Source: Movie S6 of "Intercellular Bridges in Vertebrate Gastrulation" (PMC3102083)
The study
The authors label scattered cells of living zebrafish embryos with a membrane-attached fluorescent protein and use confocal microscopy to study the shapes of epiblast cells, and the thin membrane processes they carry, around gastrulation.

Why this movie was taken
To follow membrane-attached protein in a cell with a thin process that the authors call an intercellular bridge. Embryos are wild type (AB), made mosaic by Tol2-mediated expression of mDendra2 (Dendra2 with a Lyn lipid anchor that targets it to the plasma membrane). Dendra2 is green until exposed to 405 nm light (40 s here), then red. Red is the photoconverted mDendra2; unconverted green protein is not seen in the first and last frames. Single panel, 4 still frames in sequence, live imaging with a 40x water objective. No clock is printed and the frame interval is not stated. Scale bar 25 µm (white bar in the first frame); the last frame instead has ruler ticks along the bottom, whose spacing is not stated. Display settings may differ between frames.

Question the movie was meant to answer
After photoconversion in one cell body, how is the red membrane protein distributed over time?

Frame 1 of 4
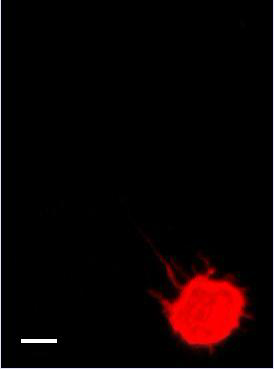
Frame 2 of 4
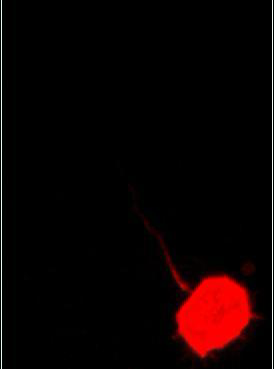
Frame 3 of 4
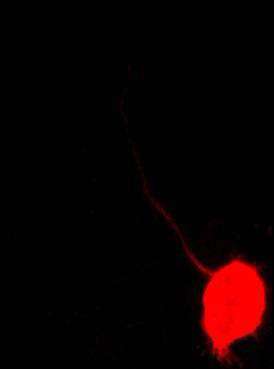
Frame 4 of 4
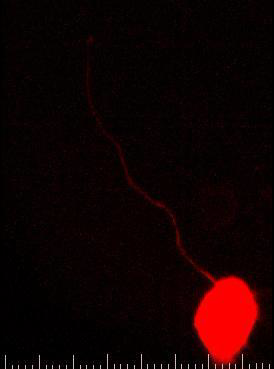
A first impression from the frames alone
The process dims near its base while the cell body stays a saturated source. The notes read the near dimming and far brightening as diffusion flattening the profile. A large cell body that keeps its converted protein should act as a nearly constant source, so diffusion alone should raise or hold the signal near the base. Here the stretch near the base drops from frame 2 onward. The body remains saturated and its darker mottling disappears by frame 4, so a dimmer display is unlikely for that frame. Inference: something besides simple filling may be acting. The process base may thin, so each length carries less membrane, or the process may stretch and dilute its protein. A restrictive neck may limit resupply after directly converted protein near the base moves outward. Bleaching, hidden depletion of the saturated body, or a focus change could give the same pattern.

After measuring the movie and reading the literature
Process base looks dimmer in last frame only
In 1 of 1 cell in this movie, one stretch of a long thin cell process looks about half as bright in the last of four pictures, but the dip is only slightly deeper than unevenness seen elsewhere, its cause cannot be tested, and the one other comparable filmed cell shows the base getting brighter.

The tests that would settle the cause could not be run: fixed-setting unsaturated stacks, a second membrane colour and bleaching at the base. What follows rests on one process in one cell.

A red membrane protein made by light in a cell body spreads into a long thin process. The first reader saw the process dim near its base from frame 2 on, while the body stayed saturated, and asked whether more than simple filling is at work.

Only part of this holds. Between frames 2 and 3 the stretch 10-30 µm out is unchanged within error (peak 87 and 81). In frame 4 it is roughly halved (46). The drop survives moving the body edge and dropping background subtraction. Next to the body, peak signal is held, though the cross-section sum fell by about 30% from frame 2 to 3. The process as a whole keeps gaining signal, 14k to 45k units.

Frame 4 is displayed differently, with a lifted background and ruler. But display alone cannot be the answer: similar frame-3 levels (111, 118, 97) become 129, 84 and 45 at neighbouring positions. Something local changed. A dip almost as deep (0.65 of its flanks, against 0.60) already lies further out in frame 3, and unconverted process in S2 shows 0.69-0.80. Frame 4's dip is the deepest, by a small margin. I therefore favour ordinary unevenness in recorded signal, from height or focus with the changed rendering, at about 50%. Real thinning or stretch stays possible at about 30%, since width is unresolved.

In the one other photoconversion movie, S4, the base brightens over 33 minutes with steady background, even as saturated body pixels fall. So the dimming repeats in 0 of 1; that cell divides, which limits the comparison. In S2 the base-to-middle ratio stays 1.2-1.7. A neck restricting supply fits poorly, because the stretch nearest the body does not dim from frame 3 to 4, when the drop happens.

The paper already argues that diffusion alone is not enough, from a linear front at 3.4 µm/min. It does not discuss the base. In its Fig 3A the ribbon near the cell looks thinner at the last time by eye, which leans towards the first reader but is thresholded and unmeasured. The other figures do not show this experiment. The printed scale makes the cell about twice the stated size, so distances may be overstated. The nearest mechanism I opened is a diffusion barrier on reconstituted tubes (PMC5576516).

Seen: a local dip in one frame. Untested: its cause. It is not evidence for restricted supply.

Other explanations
(1) Real thinning or stretching of that stretch, so each length carries less membrane: about 30%. For: the dip is local with recovery at 40-47 µm; display alone fails; the paper states minor diameter variations. Against: width is unresolved, no second colour, 1 process in 1 frame; the S2 process keeps a brighter base. 
(2) Neck limiting resupply: about 7%. For: the 3-9 µm cross-section sum falls about 30% from frame 2. Against: it does not fall from frame 3 to 4 (441/617 to 450/561) when the dimming occurs, peak is held, total rises, and S4 fills. 
(3) Directly converted packet near the base moving outward: about 8%. For: the conversion box in Fig 3B includes process beside the body, and the paper proposes active transport. Against: 5-10 µm signal doubles from frame 1 to 2 (2558 to 5273), and from frame 2 the brightest stretch stays by the body. 
(4) Bleaching or body depletion: about 5%. Against: process total and inner-body signal rise, though the body is clipped.

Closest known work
Nearest, opened: PMC3102083 (source). Same processes, probe and conversion; it reports front movement faster than expected by diffusion and minor diameter variations. Left over: one local dip near the body in one frame, not described there. 
PMC5576516 (opened, passages): protein scaffolds make a lipid diffusion barrier on membrane nanotubes, shown by bleaching; same kind of mechanism as the proposed neck, but reconstituted tubes. 
PMC8024337 (opened, passages): membrane-bound mCherry is even from tip to base of PAC2 cytonemes; steady state, no conversion. 
PMC3303793 (not opened; abstract opening): photoconvertible membrane zebrafish line for lineage tracing. 
Six searches showed no report of base dimming after conversion; that is a limited search.

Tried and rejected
Display change alone: I favoured this more in my first draft; the level-mapping test rejects it. Misplaced body edge: shifts never remove the drop. Background subtraction: raw ratios are still 0.61-0.70. Faint neighbour as brightness reference: unusable, different places and backgrounds. Width as calibre test: unresolved. Positive control: the same measurement detects a rise in S4. S2 shows a fairly steady base/mid ratio although overall brightness rises. Fig 3A was not measured.

